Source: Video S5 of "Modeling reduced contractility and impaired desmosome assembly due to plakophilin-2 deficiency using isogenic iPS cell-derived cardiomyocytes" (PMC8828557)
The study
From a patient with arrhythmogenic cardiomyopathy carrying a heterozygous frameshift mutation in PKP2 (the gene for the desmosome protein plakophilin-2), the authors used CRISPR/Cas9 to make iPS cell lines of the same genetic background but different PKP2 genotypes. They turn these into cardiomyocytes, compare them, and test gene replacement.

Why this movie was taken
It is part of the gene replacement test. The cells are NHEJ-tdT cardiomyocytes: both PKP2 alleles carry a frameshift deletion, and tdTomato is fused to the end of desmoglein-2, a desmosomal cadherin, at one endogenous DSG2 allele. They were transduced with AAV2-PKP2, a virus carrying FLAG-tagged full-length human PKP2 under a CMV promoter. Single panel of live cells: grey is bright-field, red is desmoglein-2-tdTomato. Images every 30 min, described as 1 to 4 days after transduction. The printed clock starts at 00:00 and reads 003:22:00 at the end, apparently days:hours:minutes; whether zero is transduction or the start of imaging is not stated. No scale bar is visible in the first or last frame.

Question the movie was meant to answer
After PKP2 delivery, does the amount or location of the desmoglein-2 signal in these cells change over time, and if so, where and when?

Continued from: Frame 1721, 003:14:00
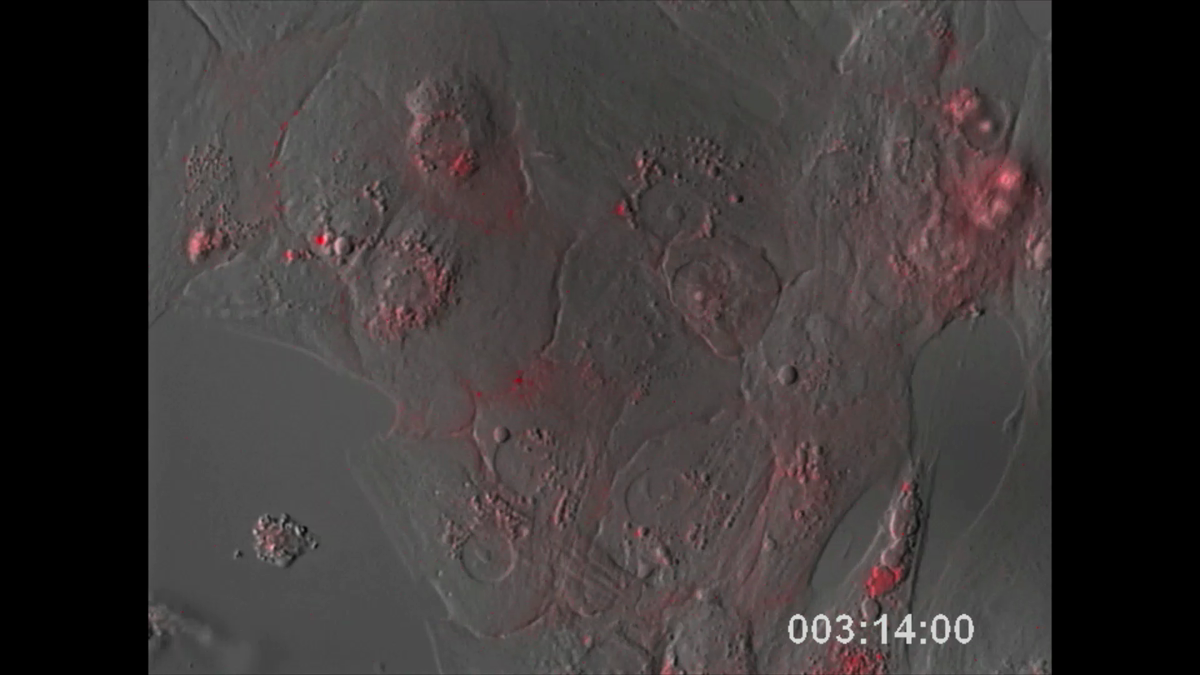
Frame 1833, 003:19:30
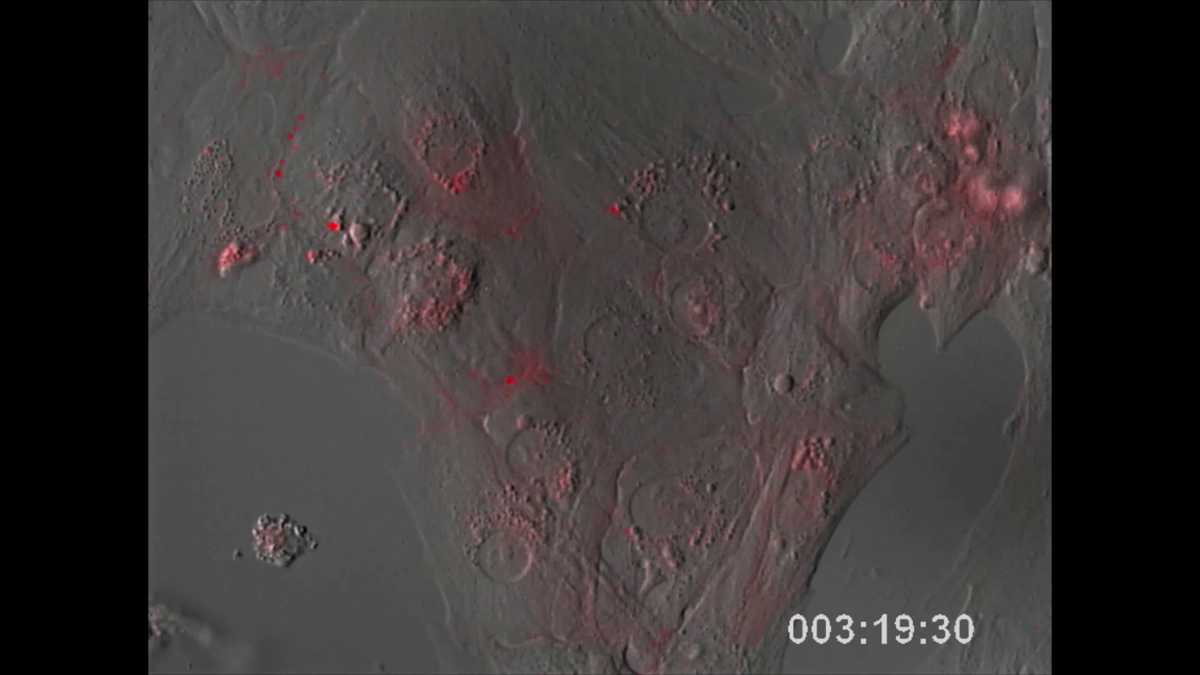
Desmoglein-2 concentrates at the two most junction-like sites, as spaced clusters rather than a filled line. The upper-left border carries a near-continuous trace at 15:00–15:30, then separates into a row of sharp beads by 16:30–19:30, more than 11 hours after it became clear. Between the large cell and the left central cell, a thin arc returns at 15:00–15:30, then condenses by 18:00–19:30 into a bright focus with radiating streaks. From 14:00 to 19:30 the beads become about twice as bright and the focus about one and a half times as bright, while the granules around the large cell's nucleus and the signal over the rest of the sheet hardly change. Focus alone would have sharpened the granules too, so cadherin is probably gathering into plaques, perhaps held by new plakophilin-2.

The vacuolated cell leaves the field by 15:00, removing much of the intracellular signal with it. The signal-rich cell's ragged margin draws into a pointed tip between smooth arches by 16:30, probably actomyosin tension pulling between remaining attachments; little desmoglein-2 marks that edge. Nuclei ringed by labelled granules become distinct there, supporting living cells beneath the blurred bright bodies. In the lower central cells, faint tdTomato streaks follow the cells' long axes, probably along stretched or overlapping membranes.

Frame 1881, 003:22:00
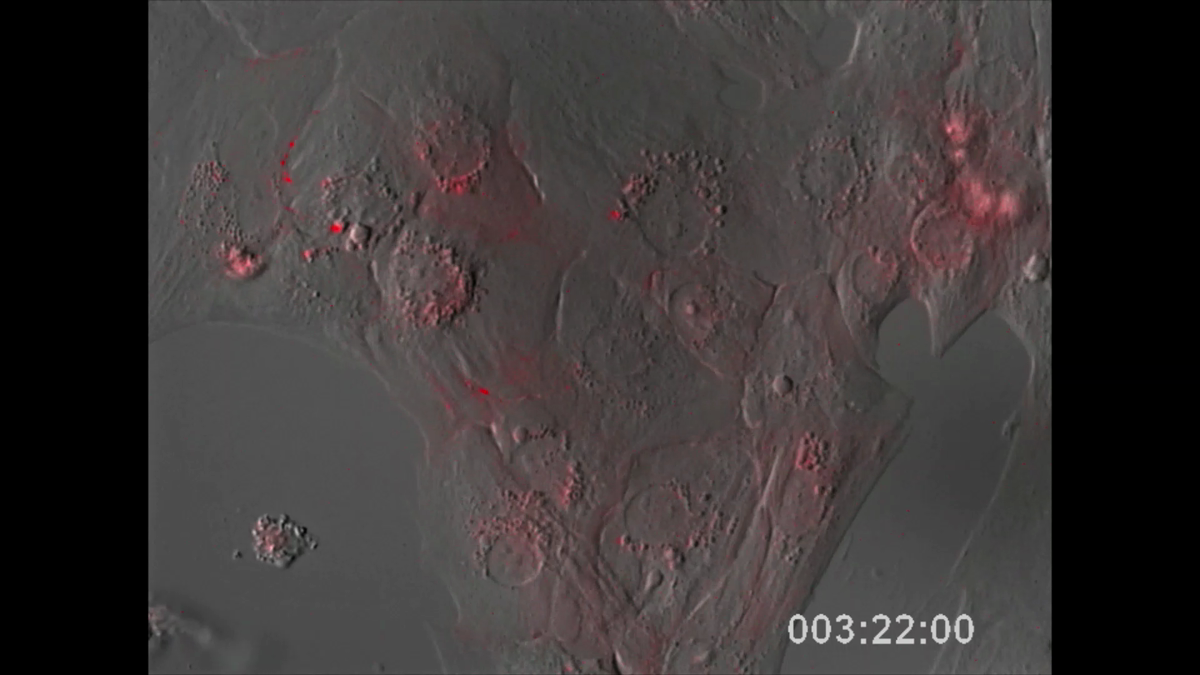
Desmoglein-2 clusters now move and reshape with the contacts that hold them. At the upper-left border, the beads shift and close up from about 21:00, and by 22:00 they follow a newly distinct curved ridge, joined by a fine trace. Having lasted some 14 hours, they fit cadherin plaques carried on a membrane under tension, possibly anchored by new plakophilin-2. Between the large cell and the left central cell, the focus lengthens into a short bar by 20:00, then slides along the border, leaving its fading haze behind; clusters may be travelling with the membrane or being sorted from the overlap. A third pool, near the top left, narrows from a diffuse patch into a thin streak.

Many sharpened ridges still lack tdTomato, and granules keep much of the signal. The movie ends with local, patchy junctional gain, not a restored network; without plakophilin-2 readout or untreated cells here, its cause remains inferred.

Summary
In working desmosomes, plakophilin-2 helps couple desmoglein-2 to desmoplakin and desmin. These PKP2-frameshift cells begin with close contacts but no continuous desmoglein-2-tdTomato line; signal sits in puncta and clumps (00:00) and does not rise for about 14 h. From about 16 h it climbs steadily inside cells, first as puncta and haze around the left central nucleus, then through most of the sheet, and it levels off by about 003:10:00. Meanwhile cells spread, separate and rejoin without visible desmoglein-2 assembly, probably through actin and other adhesions. Border signal comes later: faint traces from about 001:22:30, an arc between the large and left central cells by 002:16:00, two foci there by 003:04:30, and beads on the upper-left border from about 003:08:00 to the end, condensed out of a diffuse band. In the last hours (003:14:00–003:22:00) these clusters brighten while the rest of the sheet hardly changes. The sequence, first more cadherin within cells and then its gathering at a few contacts, fits new plakophilin-2 stabilising and anchoring desmoglein-2. Contacts still fail: the vacuolated cell breaks away by 003:14:00.

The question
Yes, the signal changes in both amount and place, though the cause is not shown. Leaving out the right side, where bright cells come and go, mean visible tdTomato rises about fifteenfold from the first half-day to the last hours, and the area with detectable signal grows from about 4% at 12:00 to 9% at 001:00:00, 40% at 002:00:00 and 65% at 003:00:00. The fold change is uncertain, because the displayed image may hide weak early signal. Cell-free ground stays dark, so this is not a rising background, but an immobile, apparently dead cell remnant also gains signal over the same days, so part of the rise may be autofluorescence or taken-up material. The change of place is more specific: foci between the large and left central cells and beads on the upper-left border at 003:12:00 and 003:22:00. Most borders remain unlabelled, and much signal stays in perinuclear granules. Without untreated cells or a plakophilin-2 readout here, the movie cannot show that gene delivery caused the gain. In other work, AAV6-PKP2 in heterozygous PKP2-mutant iPS cardiomyocytes raised plakoglobin and desmoplakin but left total desmoglein-2 unchanged (PMC11041734), so a rise in amount is not a foregone conclusion.

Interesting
Amount and location separate in time. Total signal levels off at about 003:10:00, yet from 003:14:00 to 003:19:30 the upper-left beads double in brightness while perinuclear granules do not. Existing cadherin may be collecting into plaques. I am fairly sure of the timing, less of the mechanism. Photobleaching recovery at the beads, desmoplakin co-staining and electron microscopy would test it.

Neighbouring borders differ sharply: some gain clusters while adjacent ridges stay unlabelled through 003:22:00. Perhaps both partners need enough plakophilin-2, or some cells are not cardiomyocytes. The pattern is clear, the cause a guess. Staining FLAG and troponin after imaging, and mixing transduced with untransduced cells, would test it.

Perinuclear granules become more labelled before the border clusters mature. Cadherin supply may exceed junctional capacity, leaving the rest in endosomes or lysosomes; the gain in the dead remnant makes autofluorescence a serious alternative, so confidence is low. Cells without tdTomato, LAMP1 staining, surface-desmoglein labelling and lysosomal inhibition would test this, alongside an empty-vector control for ageing or viral stress.

